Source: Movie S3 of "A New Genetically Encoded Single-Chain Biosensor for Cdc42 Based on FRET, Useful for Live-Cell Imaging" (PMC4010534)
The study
The authors build a single-chain FRET biosensor for the small GTPase Cdc42 (mCerulean donor, circularly permuted mVenus acceptor, full-length Cdc42 at the C-terminus) and test it in mouse embryonic fibroblasts (MEFs) and macrophages.

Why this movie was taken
It is part of testing the sensor in live, randomly moving MEFs, here in a cell undergoing macropinocytosis. The cells stably carry the inducible biosensor and sit on fibronectin-coated glass; no stimulus is described. Left panel: DIC. Right panel: the matching FRET/mCerulean ratio, where a higher ratio means more Cdc42 activity; the colour bar runs from 1.0 (black/purple, low) to 1.19 (red, high), and black outside the cell is background. Widefield imaging at 40×, 2×2 binning, so signal from several membrane layers can overlap. One frame every 10 s for about 16 min; replay 5 frames/s. No clock is printed. Scale bar 5 µm.

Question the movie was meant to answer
Does Cdc42 activity change during macropinocytosis in this cell, and if so, where and when relative to what is seen in DIC?

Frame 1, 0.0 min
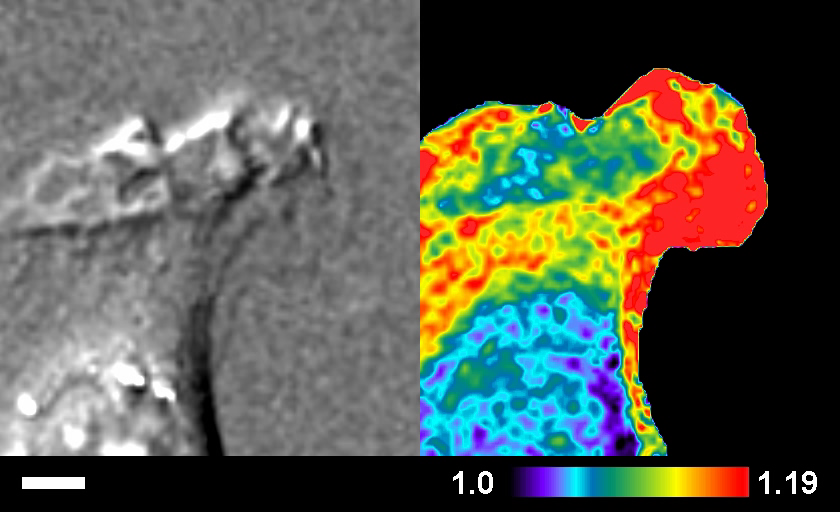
This fibroblast carries a ruffling front margin, where actin polymerising under the membrane lifts sheets off the glass. In macropinocytosis such a ruffle curls into a cup, closes and traps fluid in a large vacuole that moves inward. Rac and PI3K products are known drivers in other cells; Cdc42, which can promote branched actin through N-WASP and Arp2/3 and also acts through PAK, has a less settled role. Cdc42 is on when GTP-bound, and the sensor reports that balance as a higher FRET ratio, so the movie can test whether activity changes with ruffling, closure or vacuole maturation.

At the start, the cell has already built ruffles: DIC shows sharp-relief folds along the front, ahead of a smooth lamella and a thick, granular cell body. Some folds enclose rounded areas, possibly cups, but one frame cannot show whether any is closed. Cdc42 activity is already uneven, highest in the lobe at the front corner and down the adjoining concave edge, intermediate in the lamella, and low in the cell body. Much of the folded zone reads lower than the corner, so ruffles are not uniformly Cdc42-rich. The corner saturates the scale, hiding any further rise, and overlapping membranes are averaged within the folds.

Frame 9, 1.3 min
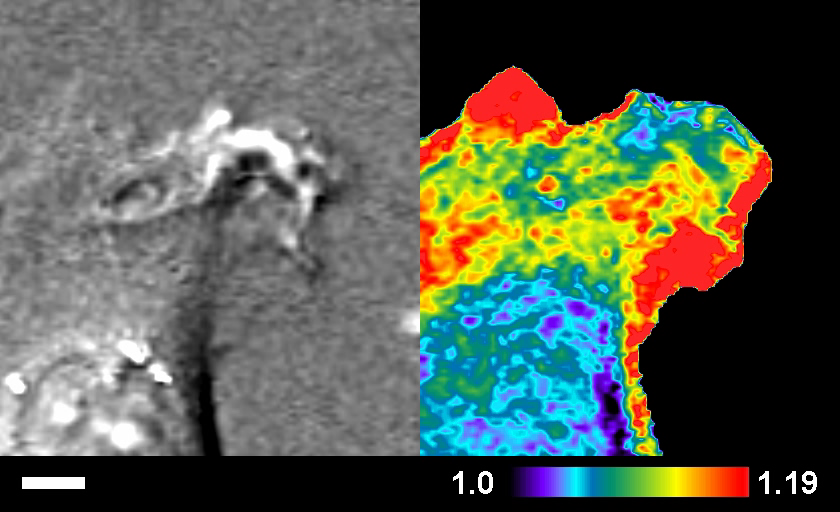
The cell is reorganising its ruffles, and Cdc42 activity is moving with the protruding edges rather than staying with the tall folds. At the corner, separate folds merge into one thick arched ridge that curls back, possibly forming a cup. As the front of that lobe draws back, its activity falls from the top of the scale to low or intermediate. Activity stays saturated on the lobe's outer and rear side, where the membrane extends rearward.

Farther along the front, a new lobe grows over the last half minute and is almost uniformly high. It has little DIC relief, so it is probably a thin, flat sheet, though weak fluorescence there makes its ratio less certain.

Behind it, the loose folds reduce to a compact oval ring, a candidate macropinosome whose closure is unproven. A small spot of higher ratio, rimmed by lower values, persists there from about 0.5 min. That could be local Cdc42 activation, but overlapping membrane or slight motion between channels could produce it too. The cell body stays low.

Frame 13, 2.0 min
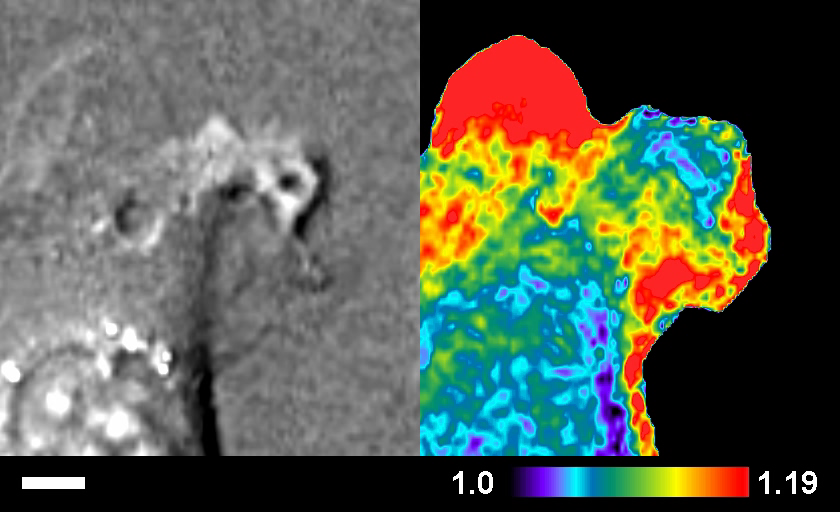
The cell's main protrusion has shifted to the new lobe, which advances steadily with Cdc42 activity saturated nearly throughout. A faint DIC arc now traces its rim, supporting a thin lamellipodial sheet rather than a tall ruffle. Cdc42 is probably helping drive actin assembly there, though the images show only that the two coincide.

Behind it, the oval ring rounds up and moves about 2 µm inward, as expected of a macropinosome that has sealed or nearly sealed. A small higher-activity spot stays roughly with it, fading briefly midway. That favours a link with the ring, but the spot is barely above the surrounding flicker.

At the corner, the arched ridge subsides, leaving a compact ring around a dark centre, a second candidate cup. Cdc42 activity is low along this fold but stays saturated on the outer rim. The rearward patch shrinks mostly in the last 10 s, so its decline needs later frames to confirm.

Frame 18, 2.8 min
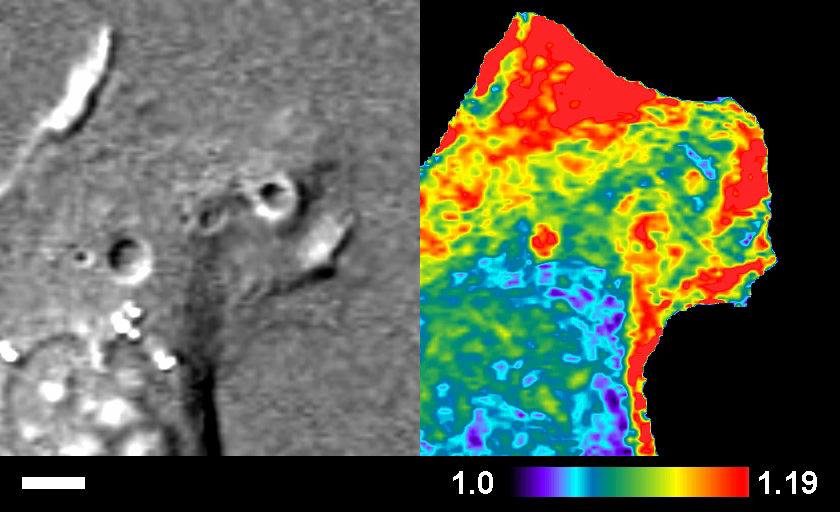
The first macropinosome has most likely sealed: the oval ring sharpens into a round vacuole and travels about 3 µm farther toward the cell body. The higher-activity spot now persists in every frame, near the top of the scale, and moves inward with it, so it stands clearly above flicker. It appears slightly ahead of the vacuole, but the corner ring's spot is shifted frontward in the same way, so the two panels are probably offset by about 1 µm and the spot probably lies over the vacuole. This favours Cdc42 remaining active on or beside the macropinosome after it rounds, though overlapping membrane is not excluded. The corner cup also becomes a rounder ring and gains a smaller, weaker rise from about 2.3 min.

The new lobe advances more slowly and narrows to a point as the notch beside it fills. One flank folds into a tall ruffle, sharp in DIC from 2.5 min; a strip of lower Cdc42 activity appears there one frame earlier and widens. Flat protrusion thus again reads higher than the fold, perhaps as Cdc42 switches off during folding. The corner's rearward patch breaks up unevenly, while high activity persists along the nearby edge, beside another growing fold.

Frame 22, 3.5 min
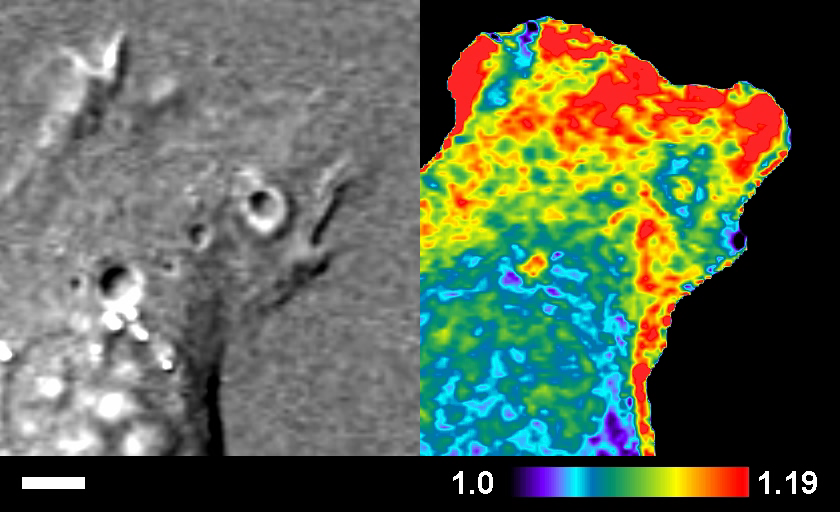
The macropinosomes keep maturing, and the older one carries its active spot into less active cytoplasm. That vacuole moves about 2 µm inward and comes to lie against bright granules by the cell body, though contact does not show fusion. Its spot stays saturated until about 3.0 min, then drops just below the top of the scale, from a ratio near 1.18 to 1.15. The surrounding cytoplasm falls by almost as much, so the spot's excess barely changes and need not mean that the vacuole is losing active Cdc42. The corner vacuole, similar in size, has a weaker central rise inside a low-activity ring. A vacuole excludes cytosolic sensor, so thin cytoplasm over it, or a small focus difference between the two fluorescence channels, could also raise the centre.

At the corner, the rear fold flattens and its edge retracts as activity collapses from saturated to very low, probably with weak signal at the extreme edge. The neighbouring front edge pushes outward, still saturated. The main lobe stalls and its high zone breaks up; its ruffle forks over a persistent low strip, while the flank beyond spreads with high activity.

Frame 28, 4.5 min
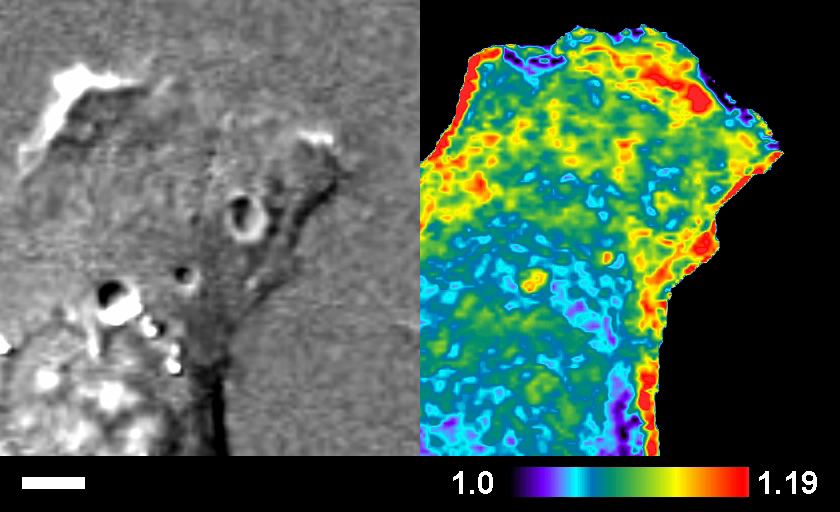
The front is switching from flat spreading to folding, and Cdc42 activity falls as it does so. On the main lobe's outer flank the high zone shrinks from about 3.8 min, and a thick ruffle rises sharply in DIC at 4.1 min. The broad active band behind the front then drops to intermediate levels, mostly from 4.1 to 4.5 min. The cell body barely changes and the rear margin stays high, so bleaching is unlikely; GTP hydrolysis or weaker GEF input at the front is more plausible. The notch beside the corner also fills, behind a low-ratio rim where weak signal or edge motion may distort the reading.

Activity returns in a thin band along the corner's rear edge as its lower bulge retracts, so high activity does not mark only advancing membrane.

The older vacuole's spot briefly returns to saturation at 3.6 min, then fluctuates lower, and its excess over the nearby cytoplasm now also dips before partly recovering. The corner vacuole's rise is strongest at 4.1 min. A third, small vacuole moves about 3 µm inward and shows a similar spot from about 4.1 to 4.5 min, brightest at 4.3 min; so few frames make only a tentative link with the vacuole.

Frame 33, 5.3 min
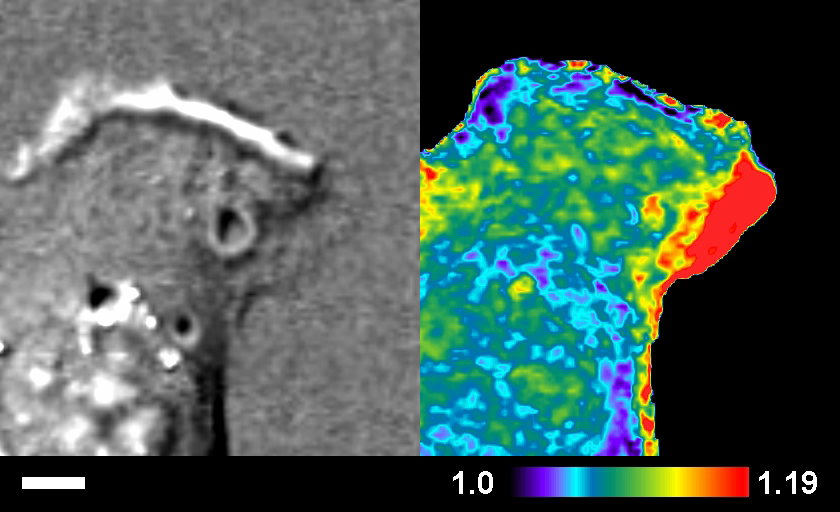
The cell is now folding its whole front while opening a new flat protrusion on the corner's rear side, and Cdc42 activity shifts with it. Two separate ruffles extend toward each other and join into one continuous ridge by 5.1 min, as the front draws back 2–3 µm. Activity drops first: the active band breaks up and a low strip spans the front by 4.8 min, outlined by a higher rim that soon weakens. The outer flank's saturated edge also collapses after 4.8 min. Loss of active Cdc42 may therefore accompany early folding, though tall, moving membrane can distort the ratio.

From 4.9 min, the corner's concave rear edge fills outward as a broad, saturated sheet with little DIC relief, probably a new lamellipodium.

The third vacuole travels about 4 µm inward, but its spot is gone by 4.6 min, so a rounded, moving vacuole does not always carry one. The corner vacuole's spot flickers; the older one's stays intermediate while crowding granules hide part of its vacuole.

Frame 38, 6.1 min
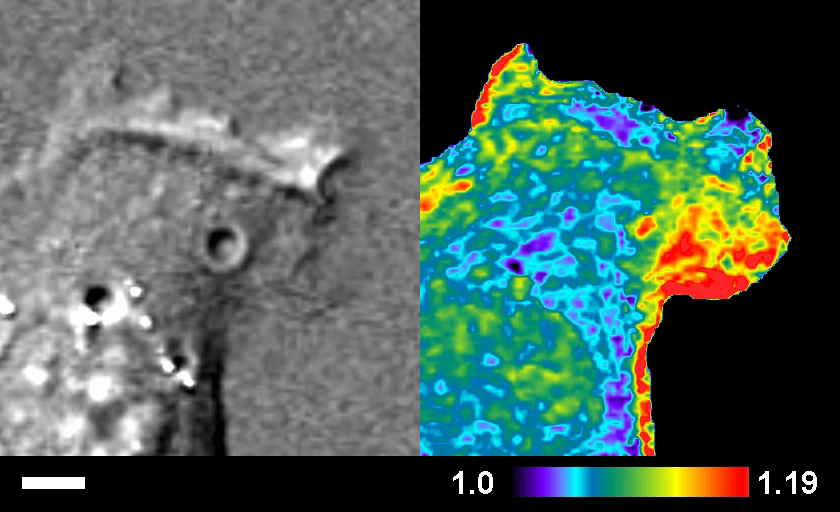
The front ridge is relaxing and splaying forward, while the corner's rear sheet keeps spreading and confines its active Cdc42 to the advancing margin. The ridge keeps its sharp relief until about 5.6 min, then broadens into ragged folds, with a thick, curled fold at its corner end by 5.9 min. A low-activity strip widens along the ridge at 5.8 min and outlasts the loss of relief, so fold height alone probably does not explain it. On the outer flank, membrane pushes out into a point from 5.6 min, with its edge saturated again.

The rear sheet advances another 2–4 µm, fastest before 5.8 min, and its rear margin is still moving at about 3 µm/min at the end. Its interior meanwhile drops from saturation, sharply at 6.1 min, leaving activity mainly along that moving margin, while only faint ripples appear in DIC. Active Cdc42 thus withdraws from the older part of the sheet before any tall fold forms there.

The corner vacuole becomes rounder and drifts about 1.5 µm inward. Its spot fades near 5.6 min, then returns strongly at 5.9 min, so activity near a rounded vacuole need not decline steadily. The third vacuole reaches the granules without a clear spot.

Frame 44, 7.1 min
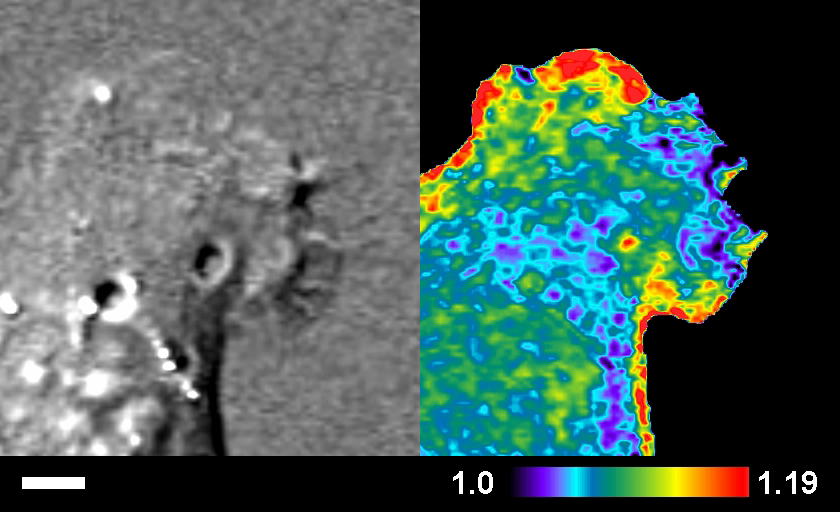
The cell is handing protrusion back from the corner to the front. The ridge loses its DIC relief by about 6.4 min, and small patches of high Cdc42 activity appear along the front from 6.3 min. A flat lobe then advances 2–3 µm, mostly after 6.6 min, and saturates by 7.1 min. Activation thus begins slightly before rapid advance, consistent with Cdc42 helping start actin assembly but not proof of it.

At the corner, a low-activity zone expands around the curled fold from 6.4 min, then spreads along the outer edge as it retracts, leaving pointed projections and ragged folds. Weak signal makes ratios at the tips unreliable. The rear sheet's saturated band advances another 1–2 µm until 6.4–6.6 min, then thins to a rim as the margin stalls.

The corner macropinosome moves nearly 2 µm inward, its bright spot following in every frame, which strengthens their association. The older vacuole emerges from the overlying granules at about its earlier size.

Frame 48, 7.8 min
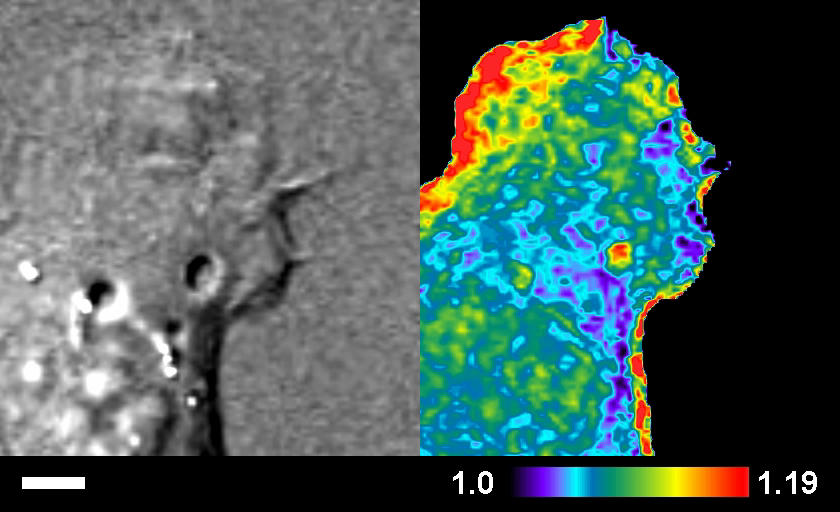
The cell is steering its protrusion away from the corner, and active Cdc42 is being redistributed rather than simply rising. The new lobe advances another 2–3 µm. It first saturates across its front, but from 7.4 min the flank facing the corner breaks up and falls to intermediate or low levels. The saturated band meanwhile thickens on the outer flank, where the notch fills. Ripples appear in DIC behind the less active flank at 7.8 min, possibly early folding after Cdc42 activity has dropped.

The corner is collapsing: its projections withdraw up to 4 µm, and loose folds draw together into one angular ridge, not a proven cup. The rear sheet's interior loses activity mostly by 7.3 min, before most of its shrinkage, leaving a thin active rim.

The corner macropinosome moves about 1 µm inward. Its spot dims at 7.3 min, then recovers and broadens, while the older vacuole's stays weak. Active Cdc42 thus probably persists or is renewed near this vacuole well after rounding, though overlapping membrane remains possible.

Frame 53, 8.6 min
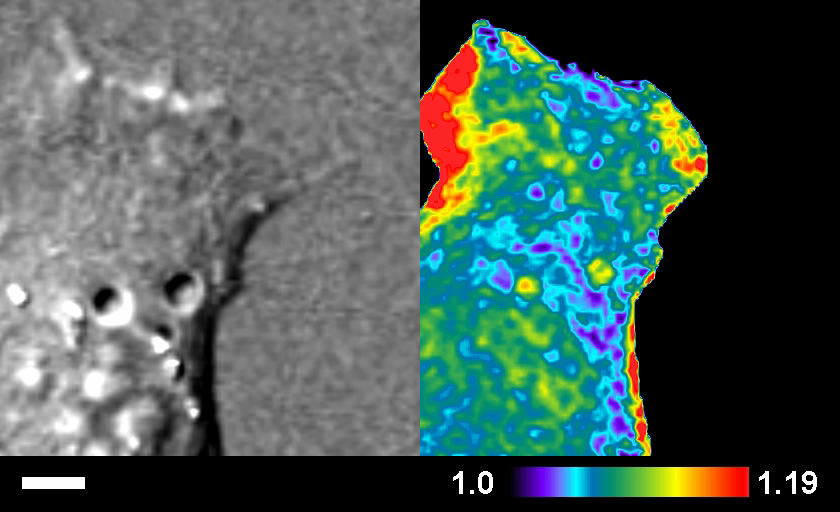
The cell is turning: active Cdc42 concentrates on the advancing outer flank while the flank facing the corner folds and withdraws. The outer flank pushes out at least 3 µm, until it leaves the field, and its saturated band thickens. On the other flank, the ripples seen at 7.8 min become a sharp ruffle by 8.1–8.2 min, behind an edge that draws back about 4 µm. A low-ratio strip widens there until about 8.4 min, supporting loss of active Cdc42 around folding, though weak edge signal contributes. A second fold rises near the lobe's tip from 8.4 min, beside still-saturated membrane, so activity need not fall widely first.

The corner's angular ridge flattens into one smooth fold without leaving a new vacuole, so it was probably a failed ruffle. Its tip rounds and gains activity without clear advance.

The corner macropinosome moves about 2 µm inward as its spot weakens. The older vacuole's spot brightens, disappears at 8.4 min and returns, so its recovery is uncertain.

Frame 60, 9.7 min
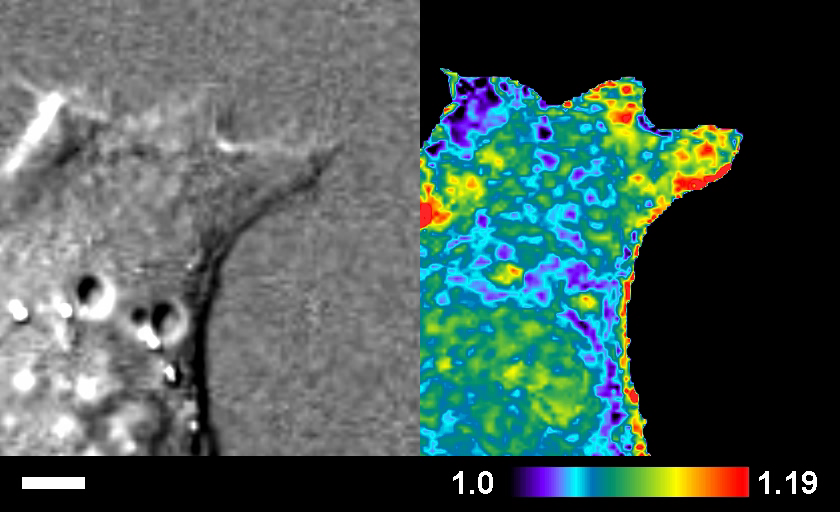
The outer flank's drive has ended: the cell folds that membrane into a thick ruffle and withdraws the front about 4 µm, so the turn was short-lived. The saturated Cdc42 band thins from 8.7–8.9 min, as the fold near the lobe's tip lengthens. DIC relief is strong by 9.2 min, and a very low-activity zone then spreads beside the ridge. The loss begins as folding starts and deepens as the ruffle grows, probably through inactivation, though thick, moving membrane may exaggerate the low ratio.

The corner tip, already active at 8.6 min, now extends 2–3 µm into a point. A second active projection emerges beside it from 9.2 min, as the intervening edge draws back behind a small new fold. Activity thus preceded advance at the tip.

The corner macropinosome moves about 2.5 µm inward; its spot is bright at 9.1 and 9.4–9.6 min, then dims. The older vacuole's weaker spot shifts with it. A small vacuole touches the corner macropinosome, but their outlines stay separate, so fusion is not shown.

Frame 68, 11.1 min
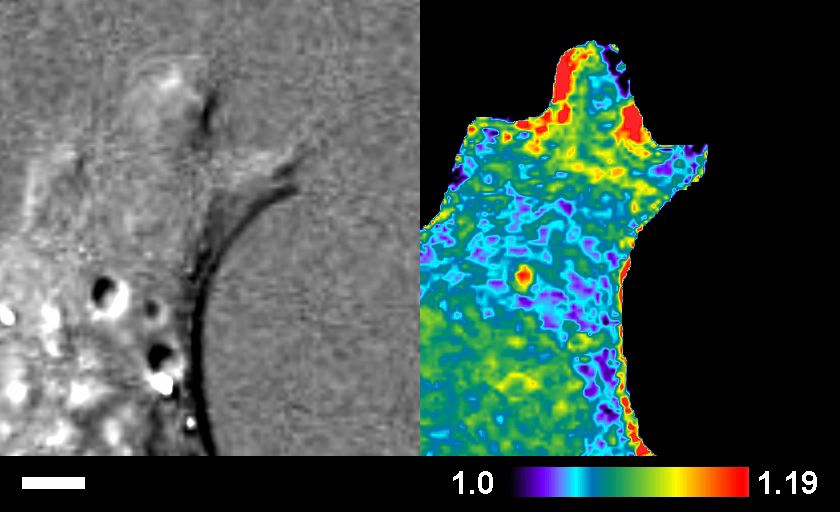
The cell moves its active protrusion again, from the corner tip to the projection beside it. That projection was already active at 9.7 min, gains a saturated rim by 9.9 min, then advances about 3 µm before stalling after 10.9 min, so Cdc42 activation again leads advance. Its saturated cap splits along the two flanks as a low strip appears near the tip at 10.6 min, shortly before a compact fold brightens there in DIC. This again fits Cdc42 inactivation around early folding, although the ragged low edge may partly reflect weak signal. The corner tip loses activity mostly by 10.4 min while withdrawing 2–3 µm.

The tall outer ruffle flattens as its margin retracts, leaving no visible new vacuole; it probably failed to seal.

The corner macropinosome moves about 3 µm inward and separates from its small neighbour, arguing against fusion. Its spot fades after 10.2 min, whereas the older vacuole's recovers from 10.6 min to saturation. Activity beside each vacuole thus fluctuates independently, arguing against one simple decline after sealing.

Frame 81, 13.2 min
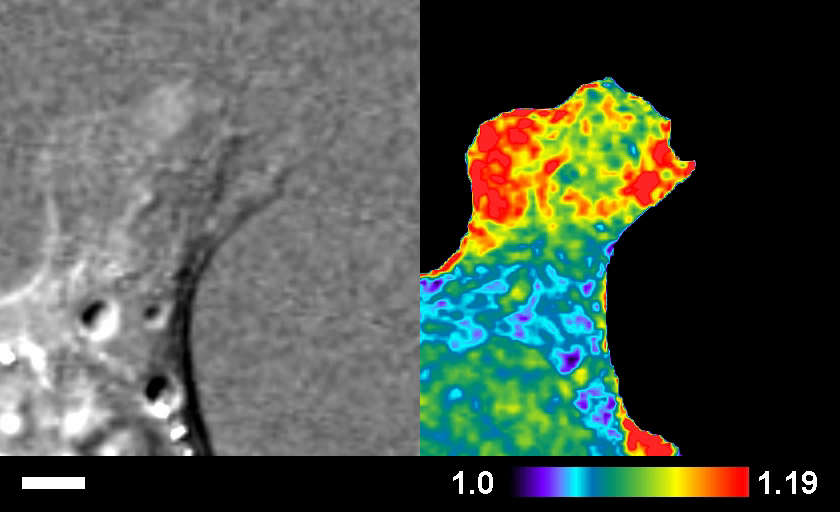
The cell abandons another attempted ruffle and respreads the projection as a broad, flat lobe, with Cdc42 activity rising again. The tip fold curls into a bright crescent by 11.7 min as the tip withdraws about 3 µm, then moves inward and shrinks to a dot, leaving no visible vacuole. A low-activity patch tracks it inward and fades with it. This strengthens the link between folding and low Cdc42 activity, although fold thickness or motion could produce the same pattern.

The outer flank is already partly saturated while the tip folds, from 11.2 min, and dips slightly near 12.2 min. It then bulges about 2 µm from 12.5 min and saturates widely by 12.9 min, so activity and spreading rise together there. The corner tip regains activity without advancing.

The cell also opens a second site: at the far end of the concave rear edge, membrane with almost no DIC relief pushes out 3–4 µm from about 11.4 min and saturates by 13.2 min. The upper part of that rear edge has meanwhile lost its high rim.

Both macropinosomes drift 2–2.5 µm inward. The older one's spot fades, rebounds briefly at 12.5 min and ends weak; the corner one's stays faint. Reactivation at the edge is therefore not matched beside the vacuoles.

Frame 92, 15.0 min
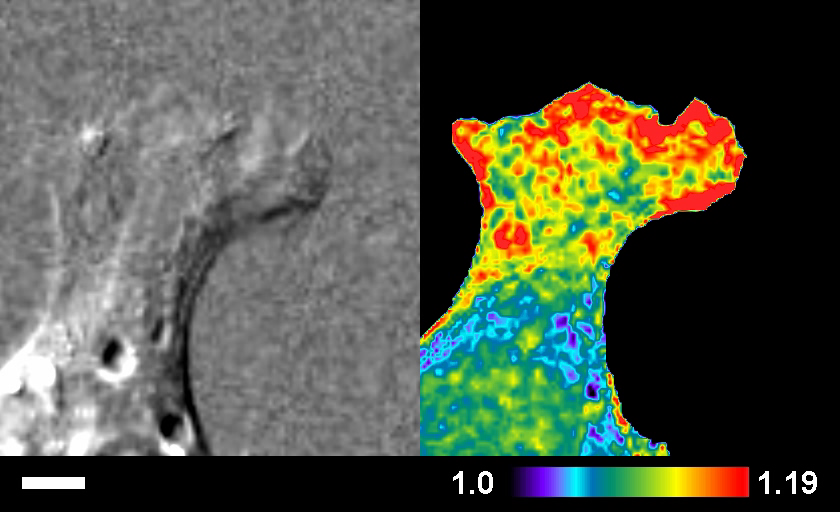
The cell swings its main protrusion back to the corner tip. There, the Cdc42 activity regained earlier without advance is now followed by outgrowth. The tip becomes a broadly saturated lobe by 13.5 min and advances steadily by about 4 µm, again consistent with Cdc42 activation preceding actin-driven spreading. By 14.7 min its interior activity drops, leaving saturated edges although advance continues.

From 13.9 min, a fold rises in DIC beside the notch at the lobe's base, then breaks into several folds. Activity around them stays mostly intermediate to saturated, so folding does not require a broad loss of active Cdc42. No closed cup appears.

On the outer flank, the broad active zone breaks up by 13.9 min and a compact fold forms near a brief low-activity patch. A saturated point then pushes out there, while the margin behind it retracts. The flat protrusion at the far end of the rear edge is most active at 13.7 min, loses most of its saturation by 14.0 min and then draws back, so the competing site is short-lived.

Both larger macropinosomes move about 3 µm inward. Their spots are weak and intermittent, so renewed edge activity has no consistent counterpart beside them.

